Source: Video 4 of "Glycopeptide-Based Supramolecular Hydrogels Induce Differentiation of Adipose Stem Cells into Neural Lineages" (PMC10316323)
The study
The authors make supramolecular hydrogels from a short aromatic peptide (Fmoc-FF) or the same peptide carrying a sulfated sugar (Fmoc-FF-GlcN6S), prepared by a temperature or a solvent switch. They culture primary human adipose derived stem cells (hASCs) on them in basal medium, without added differentiation factors, and examine how the cells behave.

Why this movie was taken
It is the control of a set of four; the other three show hASCs on the gels. Here the cells are on ordinary tissue culture polystyrene (TCPS), with no gel. It is a single grey-scale transmitted-light view inside a black border. No fluorescent marker is mentioned; the paper describes imaging unstained cells by contrast microscopy on an inverted microscope. The series covers 11 days; the last frame is labelled "11 days". The frame interval is not given. A scale bar is visible in the last frame, but its value is hard to read.

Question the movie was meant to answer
How do the attachment, shape, number and arrangement of hASCs on the control plastic compare over the culture period?

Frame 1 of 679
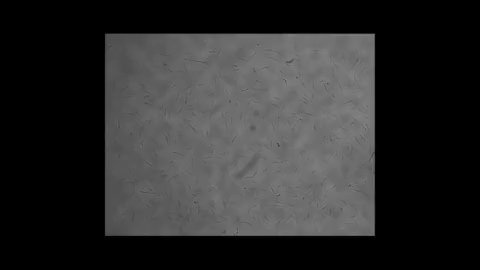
Adipose-derived stem cells are adherent mesenchymal stromal cells that need a surface to hold. On tissue culture polystyrene they do not bind the plastic itself but proteins adsorbed onto it from the medium, such as fibronectin and vitronectin. In other work, integrins gripping these proteins build focal adhesions and actin stress fibres, and the stiff substrate lets the cells pull hard, flatten and take on a fibroblast-like spindle shape. Spread cells can then migrate and divide until contact with neighbours restrains them. With no gel and no differentiation factors, this control asks what the cells do by default over 11 days: whether they stay attached, how they multiply and whether they organise.

Attachment and spreading have already happened here, so the series begins after seeding rather than at it. Most cells are thin, elongated spindles, faint because flat, unstained cytoplasm barely alters the light. They lie scattered as individuals or in small parallel pairs and groups, with open plastic between them and no common direction across the field, so the culture is subconfluent and has room to grow. A few compact, dark bodies are probably rounded cells, either loosely attached, dividing or dying, though debris would look similar at this magnification.

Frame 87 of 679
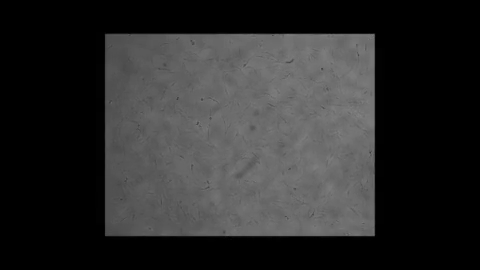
The stem cells are now migrating and dividing while staying attached; the "2 days" caption falls within this interval. Few spindles can be matched to their original positions, so the cells have crawled and turned rather than sitting where they landed. The sharp, isolated spindles have largely given way to fainter, finer outlines spread through the former gaps. This fits cells flattening further and the layer filling in, though faint outlines make cells harder to count.

Compact dark bodies roughly double in number soon after the start, and several can be followed through a division. Right of the upper centre, a spindle draws in to a dark ball, the ball becomes two touching bodies within about four frames, and these move apart and fade as they flatten. Others nearby do the same. This is mitotic rounding: in other adherent cells, focal adhesions are dismantled at mitotic entry (PMC9106588), the cortex stiffens, and the daughters respread. Not every body splits, so some may be dead or drifting cells. The curved dark body near the top has not moved and is probably debris rather than a cell. Alignment remains local, with no shared direction across the culture.

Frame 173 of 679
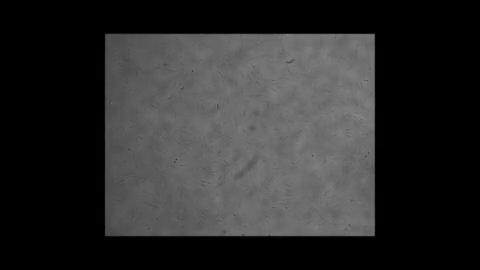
The stem cells remain attached, keep crawling and turning within a filling layer, and keep dividing. Compact bodies arise at scattered sites and typically last about eight frames. Again some can be followed: left of the lower centre, a spindle rounds into a dark ball for about ten frames, becomes two bodies side by side, and these stretch out in opposite directions as two new spindles lying end to end. In the lower right, another cell rounds and then shows two stacked bodies that fade as they flatten. Brief rounding that ends in two respreading cells, with no build-up of dark remnants, shows growth rather than loss. A few bodies behave differently, including one near the upper left that stays dark for some thirty-five frames without splitting and is more likely a dying cell or debris. New rounding is less frequent than at the start, a first hint that division is slowing.

Neighbouring spindles line up in small parallel groups, but these groups are provisional: one near the upper centre formed and then dispersed, while another shows near the right edge now. Probably crowding makes elongated cells align on contact, while there is still enough room to slide out again. No common direction or aggregation has emerged. Flat, low-contrast outlines prevent a reliable cell count.

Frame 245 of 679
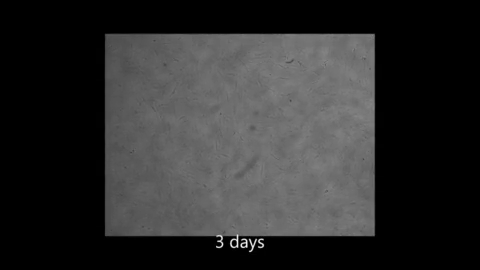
The stem cells stay attached, keep filling the layer and still divide, but less often than at the start. In the lower right, one cell rounds, stays a dark ball for about a dozen frames, becomes two bodies and flattens. Right of the centre, another resolves into two bodies that separate along the line of division. New rounding events come at roughly half the starting rate. Contact inhibition as neighbours touch would explain this, though slightly fainter contrast may hide some events.

Movement looks uneven: near the centre, one small parallel pair of upright spindles holds its place through the second half of the interval, while a long oblique alignment beside it forms and fades within about two dozen frames. Probably neighbours increasingly hem some cells in, whereas others still find room to slide. Alignment remains local, with no detachment or clumping.

If the captions mark successive days, 170 frames separate day 2 from day 3. The usual eight-frame rounding then lasts a little over an hour and the longest divisions about two, as expected for mitosis. Confluence cannot be judged from such faint outlines.

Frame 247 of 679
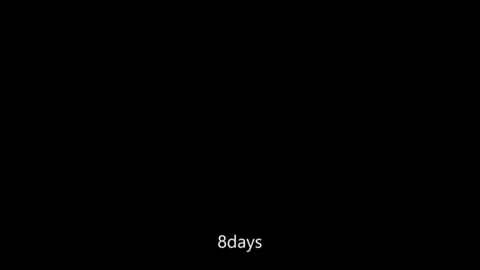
The stem cells cannot be seen here: the film cuts from the day-3 layer to a blank card reading "8 days", so about five days of culture pass unrecorded. The blackness is an edit and says nothing about cell loss or death.

The gap is long enough to matter. In one study, human adipose-derived stem cells in growth medium doubled in about 32 hours (PMC6241234), and slower rates are common, so the layer could have gone through two or more divisions and reached confluence. Crowded spindles would then probably slow, pack side by side and lay down their own collagen and fibronectin, turning the brief local alignments of day 3 into lasting parallel streams. Basal medium might instead limit growth, or cells might have detached. Cell density, shared orientation and rounding on day 8 should help separate these outcomes, but no individual cell can be followed across the cut.

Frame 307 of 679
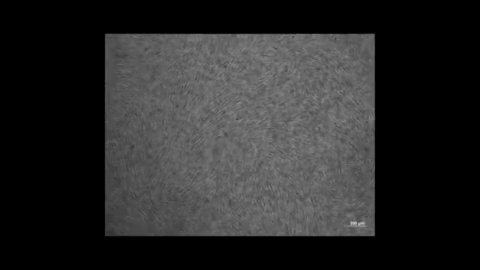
The stem cells have become a crowded, apparently continuous layer by the day-8 segment, so on this plastic they stayed attached and growth in basal medium was enough to fill the surface. Fine parallel streaks cover nearly the whole field, far denser than the scattered spindles at the start. How much of this filling happened after day 3 is less certain: that layer was already hard to read, and the debris fixed in the earlier view is gone, so the field or focus changed across the cut and the stronger contrast is partly optical.

The layer has also organised. Streams many cells wide run obliquely through the centre, turn upright toward the lower right and slant the opposite way near the right edge, so neighbouring patches merge through curves rather than sharing one direction. In other fibroblast-like cultures, crowded spindles align by steric contact, and matrix laid along them probably helps fix the pattern; plain plastic offers no directional cue.

Few compact dark bodies stand out, but rounded cells are harder to pick out in this texture, so this says little yet about division. No clumps or bare, retracted areas suggest aggregation or peeling.

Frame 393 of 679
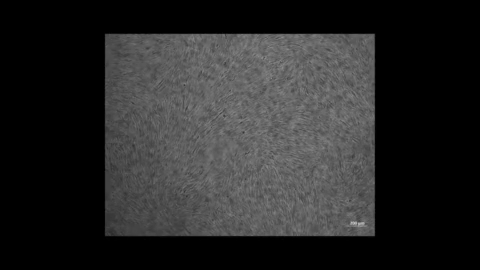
The confluent stem cells are holding their collective pattern while individuals keep shifting within it and some still divide. The oblique central stream and the steep one toward the lower right keep their courses throughout, yet the fine streaks composing them change from view to view. Cells are therefore probably sliding along their neighbours, since crowding makes turning across a stream harder than moving with it. In other fibroblast-like layers, such alignment leaves singular points where directions cannot be reconciled; the fan of streaks in the upper right, clearest in the second half, may be one. Sharper contrast contributes to that clarity early on, so further ordering cannot be assumed.

Compact dark bodies come and go at scattered sites; two near the right edge are gone about fourteen frames later. Late in the interval, one cell near the right edge rounds for about eight frames and gives way to fine parallel streaks at the same spot, and another right of the upper centre rounds and resolves into two unequal parts. These are probably divisions with daughters flattening back into the stream, so crowding has not yet stopped the cell cycle. No gaps or clumps open, so adhesion still holds the layer flat.

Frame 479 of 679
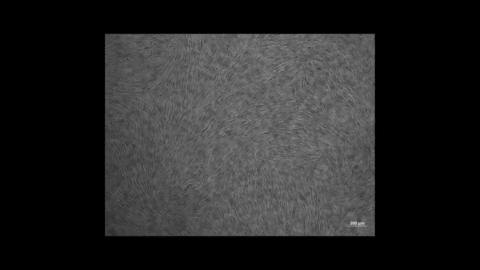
The stem cells keep their confluent, streamed layer as it passes day 9, with slow local tidying rather than any new arrangement. Below the centre, steep, oblique and flatter streams meet at a pointed junction that stays in place throughout, although its fine streaks keep changing. It is probably an orientational defect: crowded cells can slide along each stream, but removing the mismatch would require many neighbours to turn together. Neighbouring fine streaks become modestly more parallel, most visibly in the upper left, while overall contrast holds steady, so further local alignment is likely.

Division continues. On the left, a streak draws in to a dark ball as the day-9 caption shows, the ball becomes two bodies side by side about ten frames later, and both are gone within a few more frames as they flatten. At the day 8 to 9 pace of about 114 frames, the whole event takes roughly three hours. But compact bodies arise less often by the end of the interval, as expected if contact inhibition is taking hold. A pair below the centre is also conspicuous in one view and nearly gone about fourteen frames later. No gaps or clumps indicate peeling or aggregation.

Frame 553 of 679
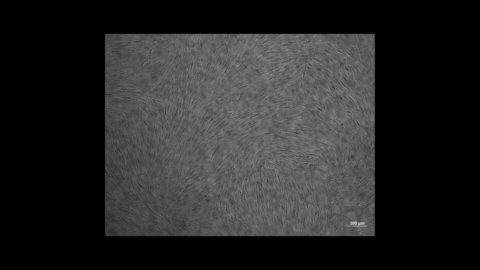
The confluent stem cells are holding their streams and moving more slowly within them. The pointed junction below the centre and the fan in the upper right both stay in place, and the fine streaks around them are replaced more slowly than on day 8, a gradual trend rather than a sudden arrest. Fibroblasts likewise lose speed quickly as they pack (PMC10372565), so crowding probably restrains these cells too, though texture cannot give single-cell speed.

Division has become rare but has not ended. Right of the upper centre, a spindle rounds for two or three frames, becomes two touching bodies, and these pull apart and stretch into two spindles lying along the stream, all in about three to four hours. The daughters settle in the direction of their neighbours, so growth adds to the pattern without disturbing it. By contrast, of two small upright bodies just below the fan, one has stayed at the same spot since the day-8 segment began. That is far too long for mitosis, so it is probably lodged debris or a dead cell.

On the left, flatter streaks bend more legibly into a steep stream, probably through continued alignment. The layer shows no gaps, clumps or peeling.

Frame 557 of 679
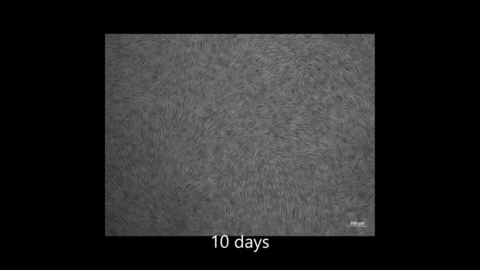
The stem cells reach day 10 as the same confluent, streamed layer, with no visible reorganisation. If the captions set the pace, about 250 filmed frames cover days 8 to 10, so these few frames span only about 45 minutes. Crawling mesenchymal cells in other cultures typically cover some ten to twenty micrometres an hour, a small fraction of a spindle's length, so fine streaks that stay in place here cannot show that movement has stopped.

The pointed junction below the centre still separates the same steep, oblique and flatter streams, and the two small compact bodies beneath it remain. The upper-right one has sat at the same spot since the day-8 segment began, so it is debris or a dead cell rather than one in mitosis; the other is fainter and undecided. On plain plastic, then, the cells have kept a flat, cohesive layer into day 10, with no gaps, clumps or peeling.

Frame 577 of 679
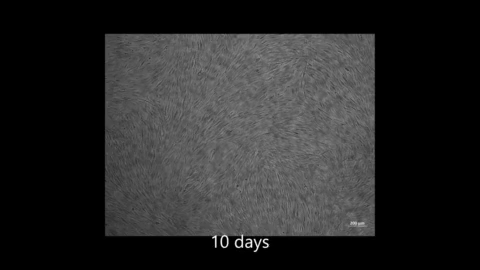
The confluent stem cells keep their streams over nearly four hours, if the captions set the pace, while individual cells still slip within them. To the left of centre, the steep stream and the oblique one fanning away from it hold their courses, but many of the fine streaks inside them are gradually replaced. This fits cells sliding along their neighbours while the crowd, and probably matrix laid beneath it, preserves the overall direction.

The compact bodies now separate better. The upper-right one of the pair below the pointed junction stays dark and in place throughout, as it has since day 8, which fits lodged debris or a dead cell. A body toward the lower right lasts about four frames, under an hour, and leaves no visible daughters, and a new one darkens beside the persistent one only in the last few frames. Brief rounding for division could explain these, as could drifting dead cells. No gaps or clumps form.

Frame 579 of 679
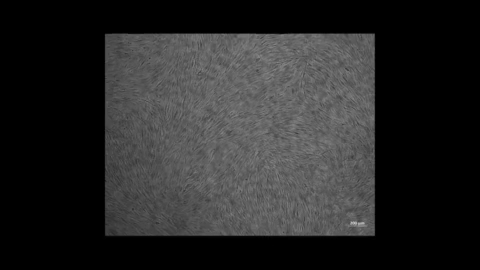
The confluent stem cells keep the same streams over these two frames, only about 20 minutes if the captions set the pace. The pointed junction and the fine streaks around it stay in register, as expected when spindles crawl only a small fraction of their length.

One small event stands out. Of the two most conspicuous compact bodies below the junction, the larger, lower-left one is gone, while its upper-right neighbour stays; the one lost is the recent arrival. If the scale bar reads 200 µm, as it appears to, the lost body was roughly 20 µm across, about the size of a rounded stem cell. It was dark for only about four frames, well under an hour. That is shorter than the divisions seen elsewhere in this layer, which end in two visible bodies, and no daughters can be made out in the mottled patch left behind. A loose or dead cell drifting through is therefore more likely than a completed division, though rounding and flattening again is not excluded. No gap opens where it sat.

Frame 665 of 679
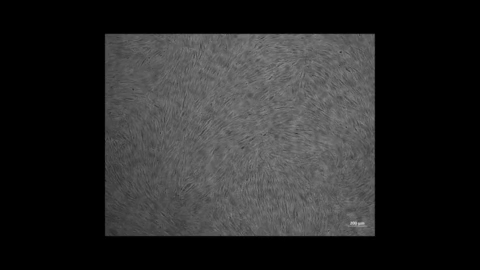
The confluent stem cells keep their collective order for another two-thirds of a day, some 16 to 17 hours at the captioned pace so far. The pointed junction, the upper-right fan and the bend on the left all stay in place, while many fine streaks around them are slowly replaced. Cells are probably still sliding along their streams, with crowding, and perhaps deposited matrix, preserving direction.

One cell clearly divides. Above the junction, a spindle draws in, stays a dark ball for about an hour, then becomes two bodies side by side that part and fade as they flatten. So even in this crowded layer some cells still complete the cycle, although such events are now several times rarer than on day 8.

Other compact bodies have a different fate. A dark, oblique one above and left of the junction and a round one beyond the upper-right fan appear about midway and remain for some nine hours without splitting, too long for ordinary mitotic rounding. Dying cells or lodged debris are more likely, though no gaps show widespread loss. Another, near the lower left, persists for most of the interval and then disappears.

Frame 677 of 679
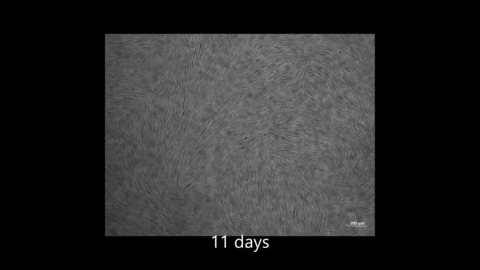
The stem cells reach day 11 as the same flat, confluent layer, with no visible reorganisation over the last two and a half hours or so. The streams and pointed junction hold their courses and most fine streaks stay in register, as expected of crowded cells sliding slowly. The oblique body above the junction and the round one beyond the upper-right fan also persist. Day 11 arrives about 110 frames after day 10, so if the captions mark full days these two have lasted about 13 hours, supporting dying cells or lodged debris over mitosis.

On plastic, then, these cells' default was to stay attached, divide, fill the surface and align into lasting streams, without aggregating or peeling, while division became rare and movement slowed after confluence. Strong adhesion to adsorbed proteins probably lets spreading win over cell–cell clustering, and contact inhibition would explain the fall in division. Shape alone cannot reveal differentiation, and cell number after confluence, including any stacking, remains unresolved.

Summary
Adipose-derived stem cells on plastic grip adsorbed serum proteins (known from other work), spread as spindles, crawl and divide until neighbours crowd them. The movie opens after attachment, with scattered spindles (frame 1). Through day 3 (frame 245) the cells stayed attached and kept moving. Many rounded up, usually for about an hour, and several can be followed as they become two daughters that flatten (for example frames 61–73, 151–171 and 189–207). New rounding fell to about half by day 3. Parallel groups formed briefly and dispersed.

About five days are cut, and the field or focus changed across the cut. By day 8 the cells formed an apparently continuous layer of streams many cells wide, curving into one another. From day 8 to day 11 (frames 307–677) these streams and a pointed junction below the centre kept their courses while fine streaks were replaced ever more slowly and became modestly more parallel. Cells probably slid along their neighbours; crowding, and perhaps deposited matrix, would preserve direction. Divisions became several times rarer but did not stop (frames 423–439, 491–511 and 607–625). A few dark bodies persisted too long for mitosis. No gaps, clumps or peeling developed.

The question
The movie answers this partly. Attachment is clear: cells are already spread at frame 1 and remain a flat layer to day 11 (frame 677), although initial adhesion was not filmed. Shape stays elongated, from isolated spindles to packed ones, apart from brief rounding. Arrangement changes clearly, from no common direction (frames 1 and 245) to lasting streams (frames 307, 479, 577 and 677). Number rises: divisions are visible before the cut, and day 8 is far denser than frame 1, but growth to confluence may fall partly within the cut, and faint outlines and differing contrast prevent counting. Fewer divisions after day 8 suggest that growth slows, but net gain is unresolved. The companion movies look different: on the glycopeptide gels cells gather into clusters, networks or rounded multicellular aggregates, and on the peptide gel most stay as small compact bodies. Fields and contrast differ, so this comparison is only qualitative.

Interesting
1. Lasting orientation defects. The pointed junction and upper-right fan are both comet-like half-turn defects that keep their places for three days while streaks change. In freely flowing active nematics such defects tend to propel themselves, so these may be pinned by crowding, friction or matrix. Persistence is fairly certain, the cause is not. Map the orientation field, stain fibronectin and collagen, then remove cells and reseed on the remaining matrix.

2. Division falls but continues after confluence. Rounding events drop several-fold from day 8 to day 10, yet a spindle still divides on day 10. Contact inhibition may be incomplete, or medium exhausted. Confidence is good for the followed divisions, moderate for the rate, because texture hides some events. Bodies lasting many hours are more likely dying cells or debris. Film labelled histone with a caspase reporter, and compare EdU pulses at days 8 and 10 with and without fresh medium.

3. Gradual slowing within streams. Over about three hours the fine texture changes roughly half as much by day 11 as on day 8, consistent with approach to jamming; fibroblasts elsewhere lose speed as they pack (PMC10372565). Confidence is moderate, since texture is not single-cell speed. Track sparsely labelled nuclei from day 3 to day 11, filming the missing days, and use confocal sections to check for stacking.

